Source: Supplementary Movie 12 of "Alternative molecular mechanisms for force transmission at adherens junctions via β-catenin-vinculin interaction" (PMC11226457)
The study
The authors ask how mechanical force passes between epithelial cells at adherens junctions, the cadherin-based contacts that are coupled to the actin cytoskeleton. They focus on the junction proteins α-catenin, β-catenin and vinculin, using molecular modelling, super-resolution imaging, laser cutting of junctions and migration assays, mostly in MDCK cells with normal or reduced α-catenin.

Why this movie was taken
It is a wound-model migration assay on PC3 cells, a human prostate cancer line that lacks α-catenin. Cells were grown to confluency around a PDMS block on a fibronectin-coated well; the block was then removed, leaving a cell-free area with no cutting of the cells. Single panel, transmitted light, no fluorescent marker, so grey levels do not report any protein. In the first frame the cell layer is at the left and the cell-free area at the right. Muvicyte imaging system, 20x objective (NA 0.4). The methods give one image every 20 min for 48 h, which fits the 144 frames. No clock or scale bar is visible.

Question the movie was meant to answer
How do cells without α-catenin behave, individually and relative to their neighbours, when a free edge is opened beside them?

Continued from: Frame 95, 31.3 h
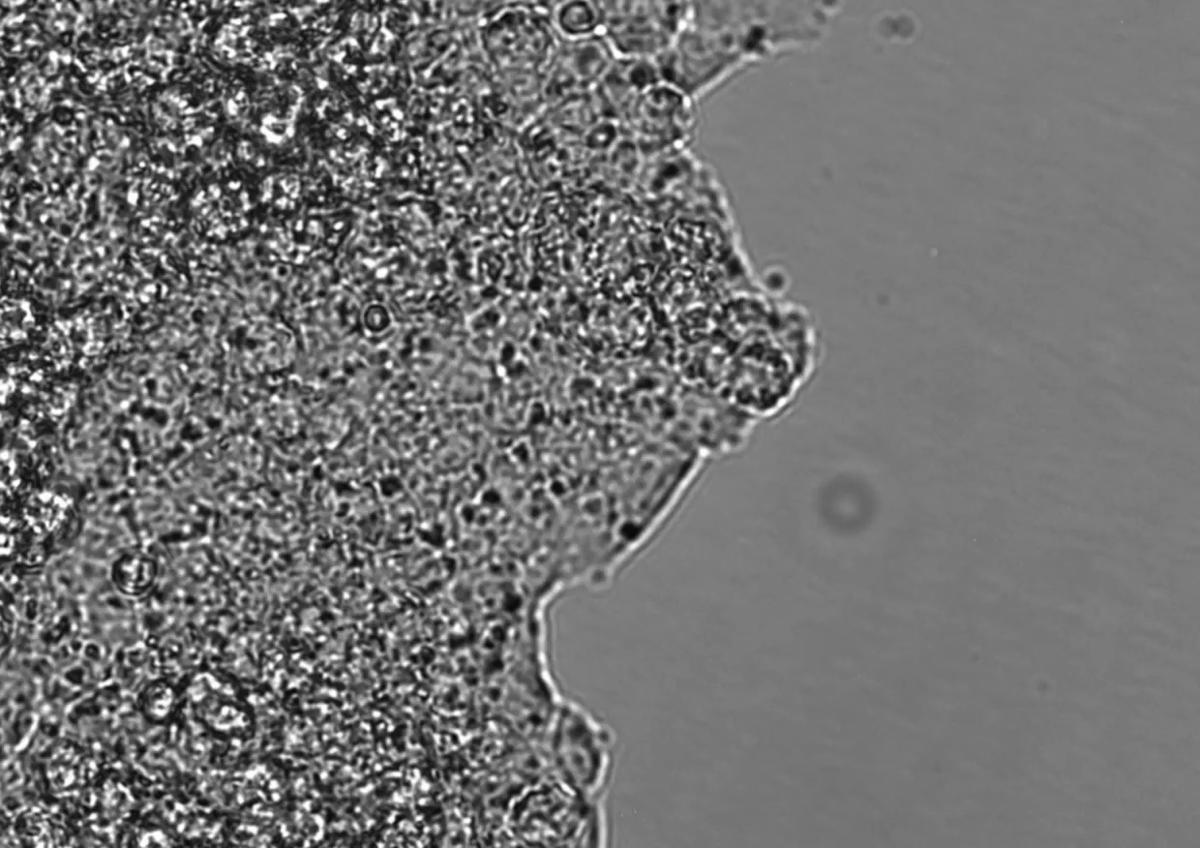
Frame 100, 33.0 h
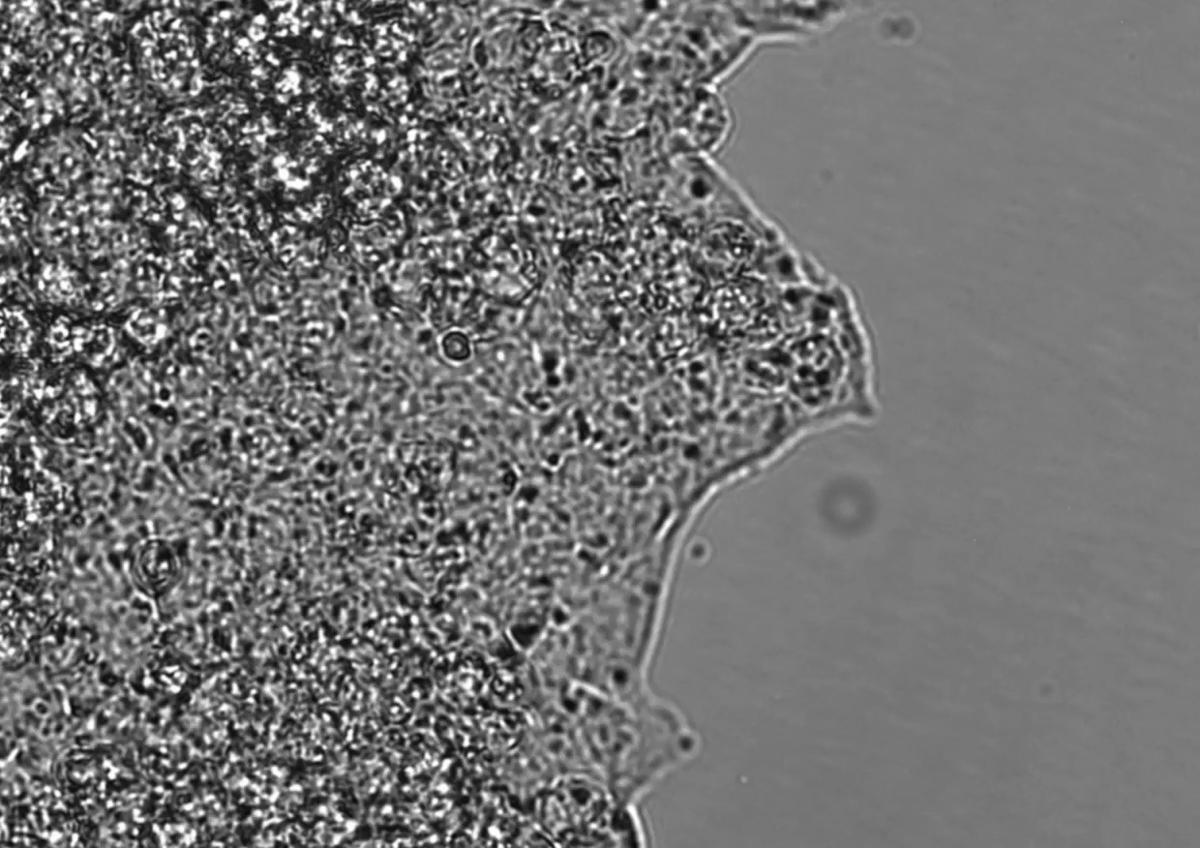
The PC3 cells fill the concave step in the flank by spreading, and the front advances again without any cell detaching. The step closes progressively rather than at once: from 31.7 h a straight, thin edge sweeps along it away from the tip, and the last part fills between 32.3 and 32.7 h with a jump of about 0.6 of a rounded-cell diameter. In all that stretch gains over one diameter and becomes smooth and steep. Next to it, the rounded cell at the far end sends out a fine spike by 32.0 h, which is replaced by a thin, fan-like protrusion by 33.0 h as the cell loses its rounded outline. Both changes fit lamellipodial extension over fibronectin, with tension perhaps smoothing the edge afterwards.

At the tip, a cluster of several rounded outlines is clear at 32.0-32.7 h, while a thin lamella runs around its outer side and ends in a point; the tip gains about seven tenths of a diameter. So many outlines favour neighbours rounding together over the single division I considered, though division is not excluded. Rounding and protrusion can thus coexist within one attached group.

The cleft cell stays rounded, and the protrusion beyond it gains little where visible.

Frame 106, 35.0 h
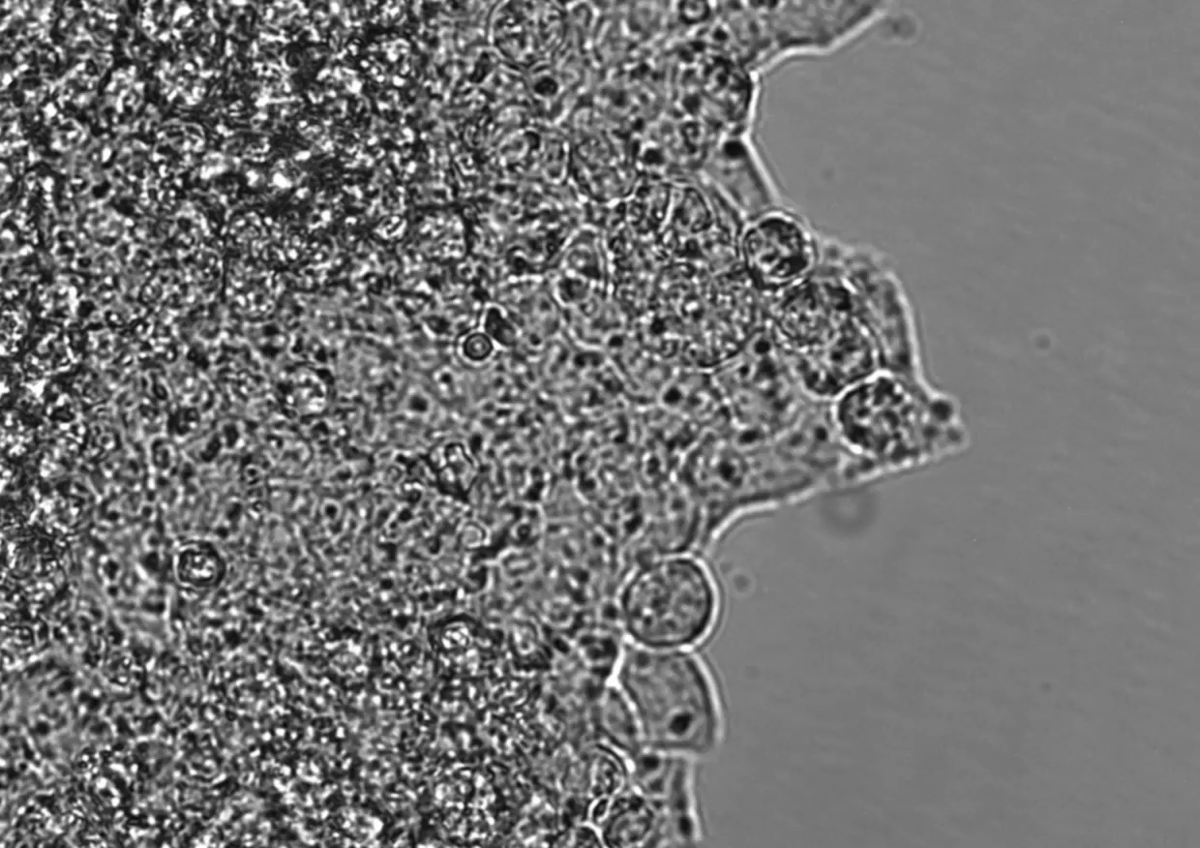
The PC3 margin enters another bout of rounding, yet the tip keeps advancing because thin lamellae stay spread around its rounded cells. A second protrusion appears on the outer side of the bulge by 33.7 h and persists while the gap beside the original tip fills in by 34.7 h. Meanwhile, several cells in a row just behind this sheet gain sharp outlines, and the foremost of them stays rounded throughout without splitting. The tip gains a little over one rounded-cell diameter in 2 h, so rounding need not stall the front if other cells, or parts of the same cells, still protrude.

The far flank changes later and faster. Its smooth edge holds until 34.3 h, bulges at 34.7 h, and by 35.0 h includes one large, almost perfect sphere. One cell rounding this completely within 40 min, while the edge toward the tip stays spread, looks most like entry into mitosis, as in the earlier spheres that gave way to pairs; local release from the substrate remains possible. The adjoining fan becomes a smooth lobe, which may be contraction without mitosis. The cleft cell does the reverse, flattening as its edge moves out. Despite this unsynchronised behaviour, no cell detaches.

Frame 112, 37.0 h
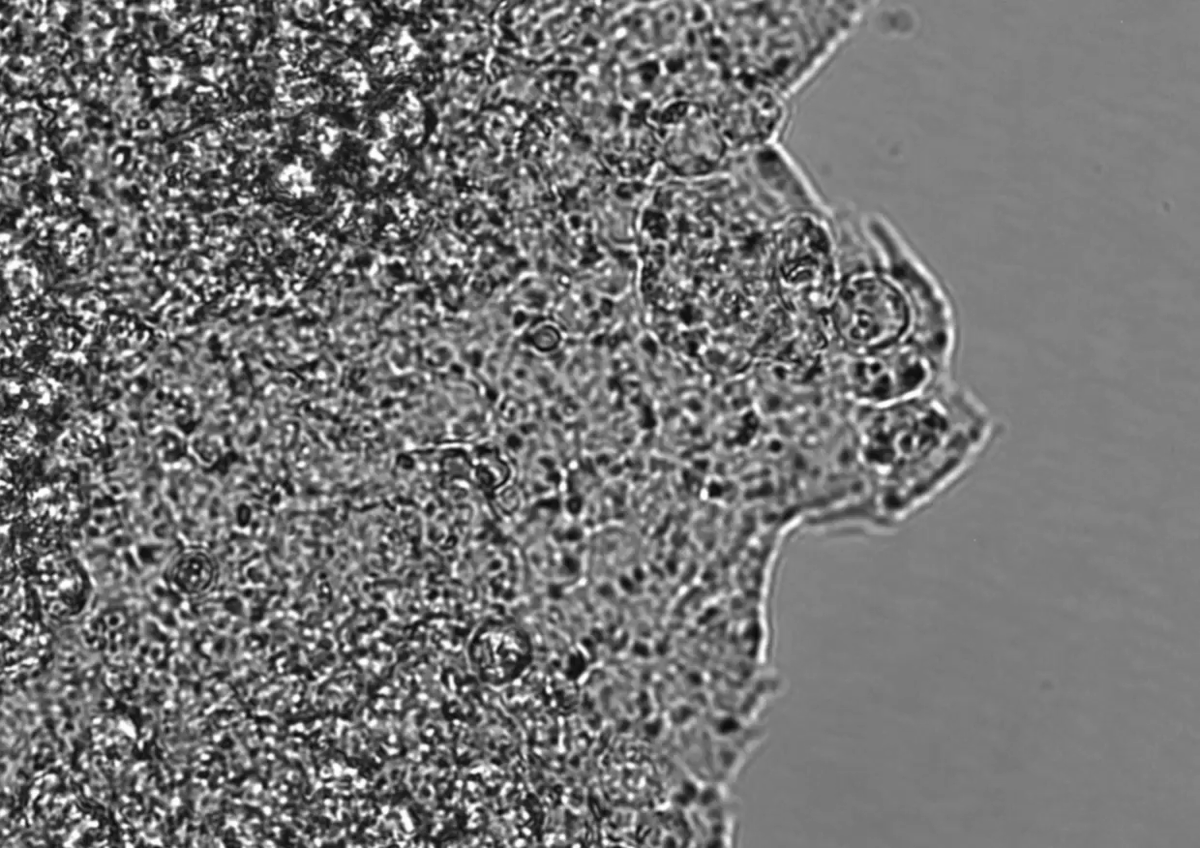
The far-flank cells come out of their rounding within about an hour, and their respreading drives most of the advance. The large sphere almost certainly divides: at 35.3 h two touching rounded cells, each about two thirds of its diameter, stand in its place, and by 35.7-36.0 h both have flattened into the margin. The whole course, from smooth edge to sphere to two flattened cells, takes little more than an hour, as expected of mitosis, although no chromosomes or ingressing furrow are resolved. The adjoining lobe also rounds up but remains single, then flattens by 36.0 h, so rounding without division occurs right beside it. The flank becomes almost straight by 36.7 h, gaining roughly half a rounded-cell diameter beyond its bulged edge, and part of it turns ragged by 37.0 h, probably with new lamellipodia.

The tip gains less than half a diameter: its point blunts by 36.7 h and re-forms by 37.0 h as its front broadens. Rounded cells persist behind its thin lamellae, and sharp borders reappear around a group behind the bulge, so rounding continues there while the flank spreads. The cleft cells and the base of the protrusion beyond advance, leaving a shallower, V-shaped notch. No cell detaches, so contact outlasts these unsynchronised shape changes.

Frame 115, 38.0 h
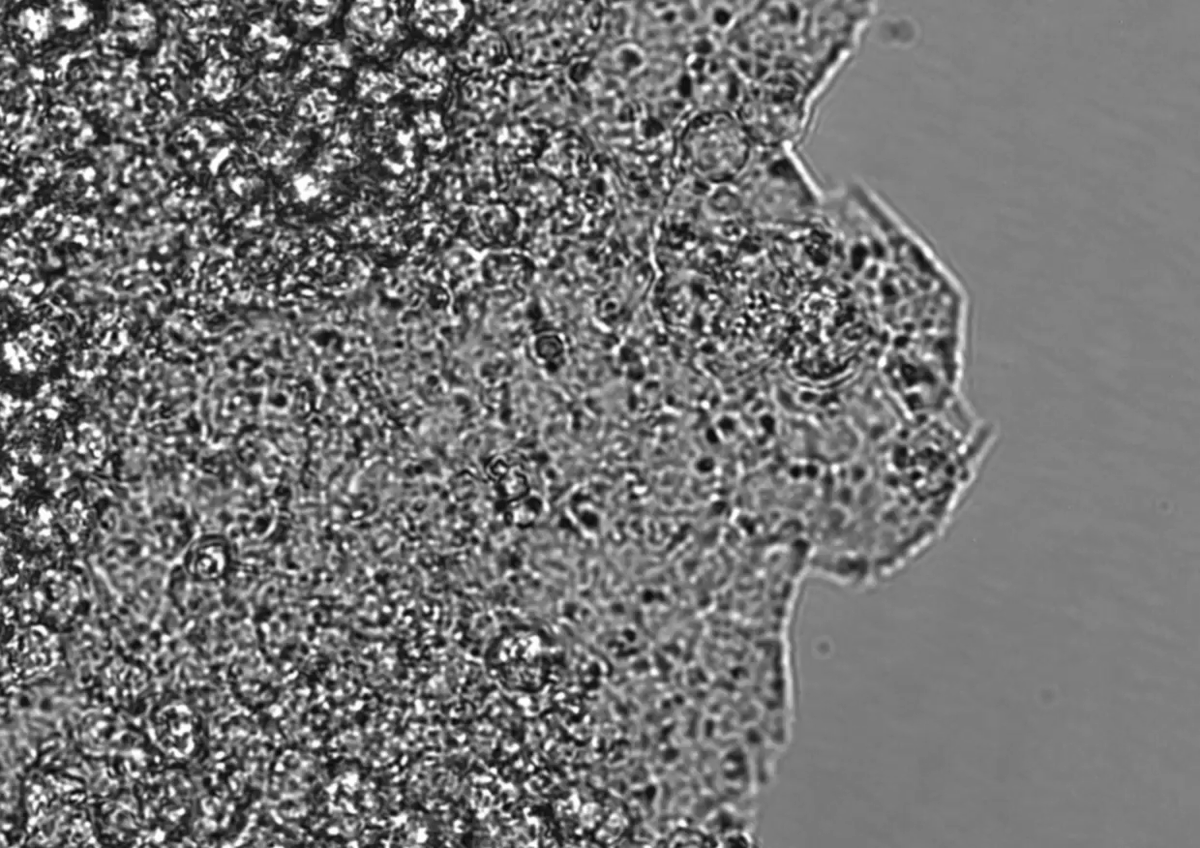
The tip cells now leave their rounded state, and the PC3 bulge widens rather than lengthens. The clearest rounded cell behind the outer lamella keeps its sharp outline through 37.3 h but loses it by 37.7 h, leaving a thin sheet with dispersed granules. This fits respreading as cortical contraction relaxes or adhesion to fibronectin is regained. The lower tip cell does so later: it is sharply rounded at 37.3 h and only partly flattened by 38.0 h. The point itself hardly moves, while the bulge's side toward the flank fills out by about half a rounded-cell diameter, probably through lateral lamellipodial spreading. So respreading need not advance the foremost point.

The flank gains about a third of a diameter and stays smooth. In the cleft, a small marginal lobe appears at 37.3 h and subsides by 38.0 h, with little net advance. Borders around the group behind the bulge partly fade, although some outlines persist there. Neighbours remain out of step yet attached; none detaches.

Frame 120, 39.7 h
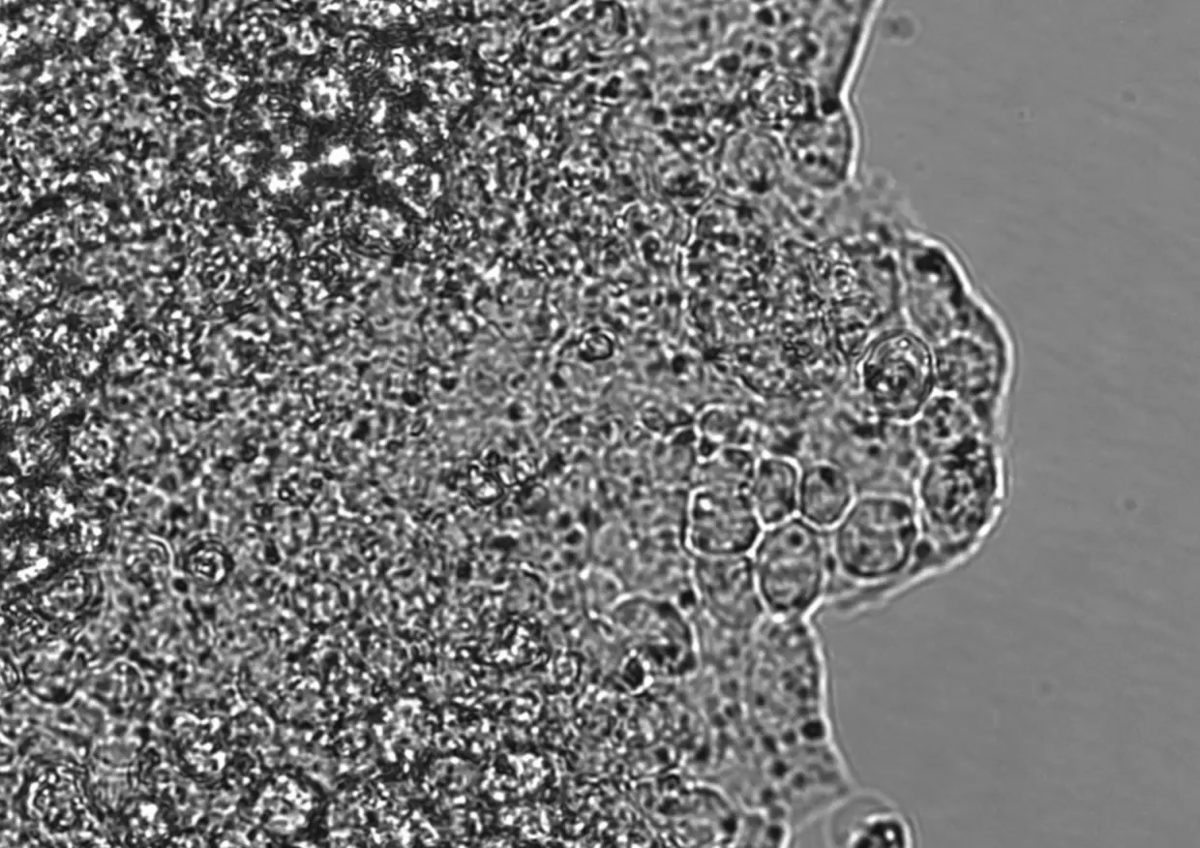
The PC3 bulge returns to rounding within 20 min of 38.0 h, so the spread state I described at its tip was brief. Two or three tip cells gain sharp outlines by 38.3 h. The front still gains about half a rounded-cell diameter by 38.7 h, then almost stalls as more cells round and the point merges into a smooth arc.

Rounding then appears behind the flank side of the bulge: a few cells by 39.3 h, and a cobblestone cluster of about seven by 39.7 h. So many at once argues against mitosis as the main cause. Cortical contraction with loss of spreading is more likely, and the clustering suggests a shared local cue, so neighbours are not wholly independent. Their borders still meet, so adhesion or crowding persists.

The flank gains about half a diameter, and a cleft cell bulges outward by 39.7 h. At the far flank, a clear dome surrounds a dense rounded cell, perhaps a large bleb or early death; its attachment cannot be judged at the field's edge.

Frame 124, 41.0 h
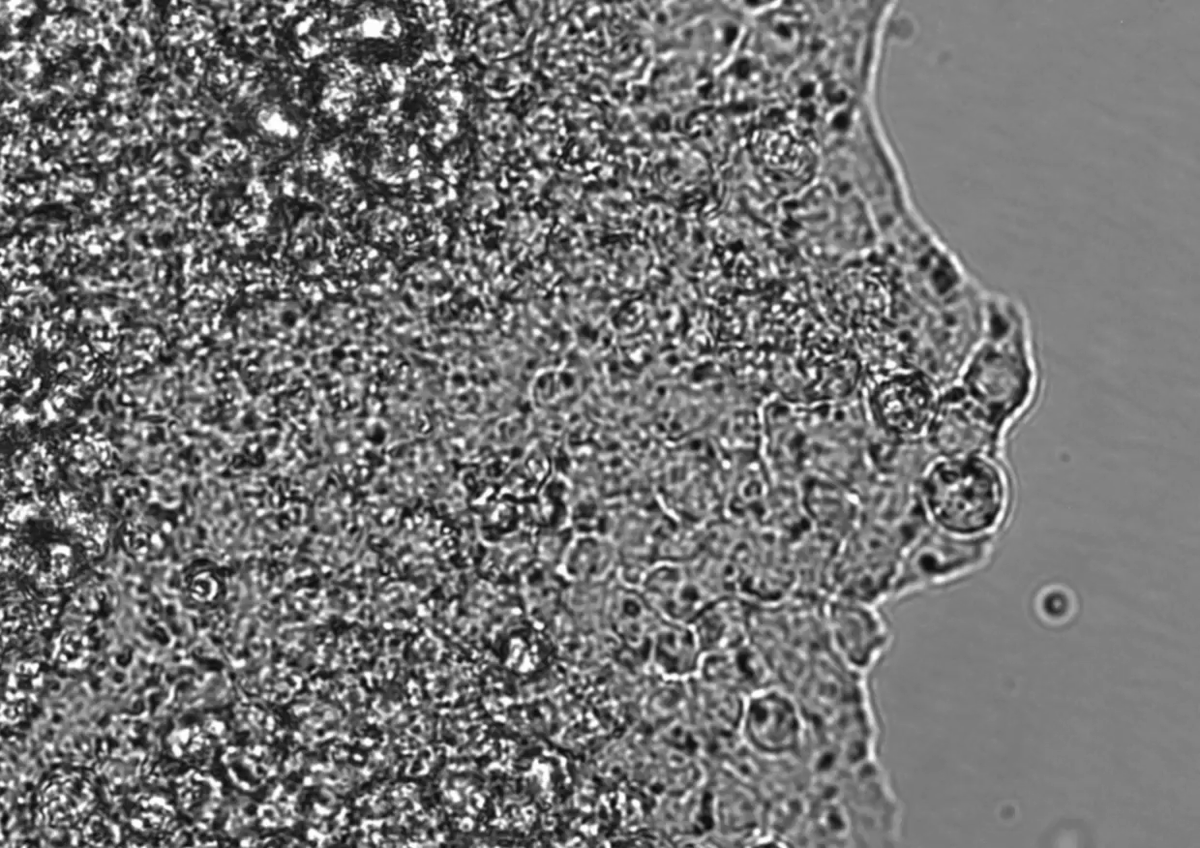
The PC3 cobblestone cluster respreads within an hour, while its neighbours round up in turn. Several of its cells remain sharply outlined at 40.0 h, but most borders fade by 40.3-40.7 h. Such brief, grouped rounding favours a contractile or adhesion change over mitosis.

On the cleft side of the bulge, by contrast, a single marginal cell probably divides. It rounds outward into a near-sphere at 40.0 h, and at 40.3 h two touching cells, each a little under four fifths of its diameter, sit there; that is the size expected if its volume is shared between two daughters. They flatten by 40.7 h, and the edge becomes a smooth concave line that nearly fills the notch by 41.0 h, probably through lamellipodial spreading, with tension perhaps smoothing it. The flank gains about half a rounded-cell diameter, and its junction with the bulge less. The tip gains only about a third, through a small ragged protrusion at 40.7 h. Next to it, a cell becomes almost spherical by 41.0 h, possibly entering mitosis.

The domed cell leaves view by 40.7 h, so its fate is unknown. A small, round free body then appears in the open area and shifts several cell diameters in 20 min, more like floating debris than a crawling cell. No marginal cell is seen detaching.

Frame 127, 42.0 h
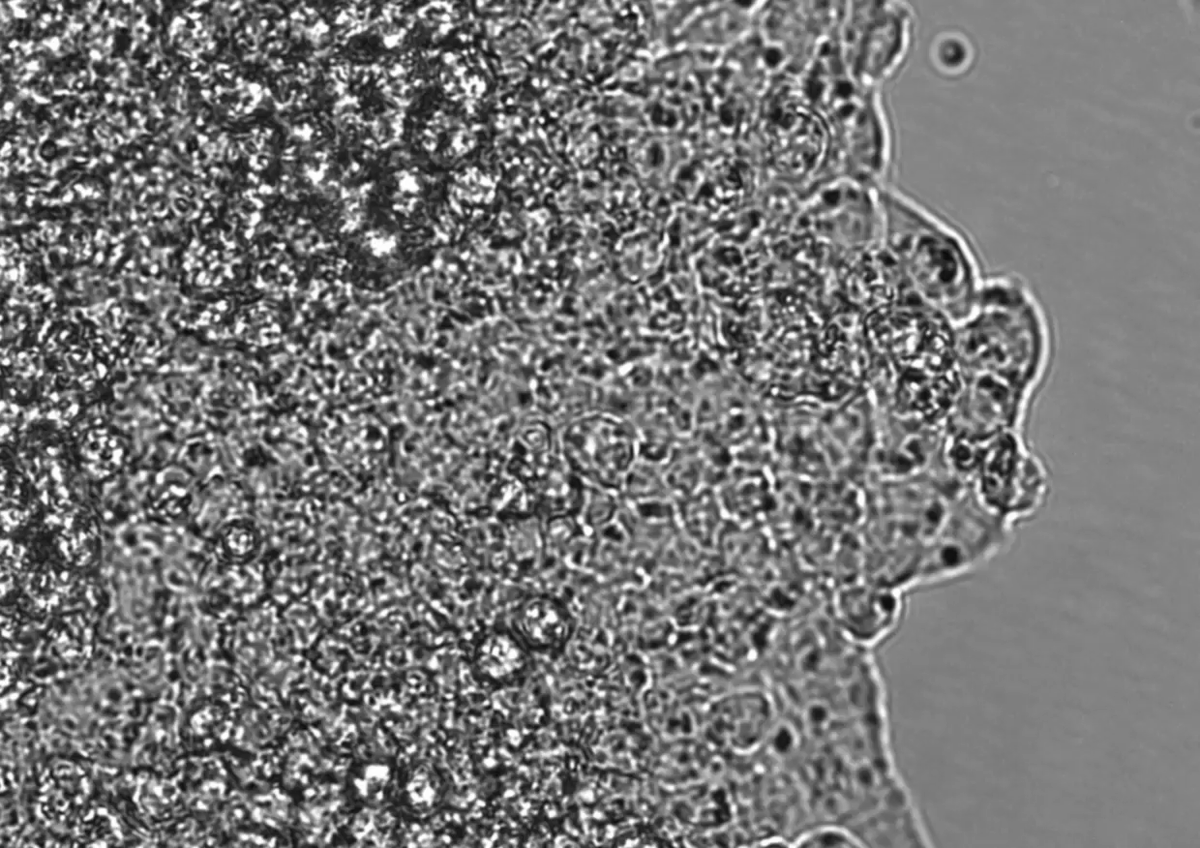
Two marginal cells of this PC3 population probably divide here, one at the tip and one on the bulge's notch side. At the tip, the near-spherical cell from 41.0 h gains a sharp line across it by 41.3 h, then gives way to smaller, dense bodies by 41.7-42.0 h, one of them carrying a small outer lobe. This order fits mitotic rounding, cytokinesis and blebbing or early respreading of daughters, although no chromosomes are resolved. Both bodies stay attached. Just behind, one rounded cell becomes two touching ones, either another division or a neighbour rounding up.

On the margin above the bulge, where the notch used to be, a smooth edge bulges at 41.3 h and becomes an elongated, two-lobed body by 41.7 h, its outer contour indented midway as if by a cleavage furrow. By 42.0 h only a smaller rounded lobe remains, at the end farther from the tip, while the part nearer the bulge has flattened. That fits late cytokinesis followed by daughters respreading at different speeds; two neighbours bulging side by side is the alternative. The tip gains little, about a sixth of a rounded-cell diameter, while the flank on the other side spreads by up to a third beyond its junction with the bulge. No cell detaches.

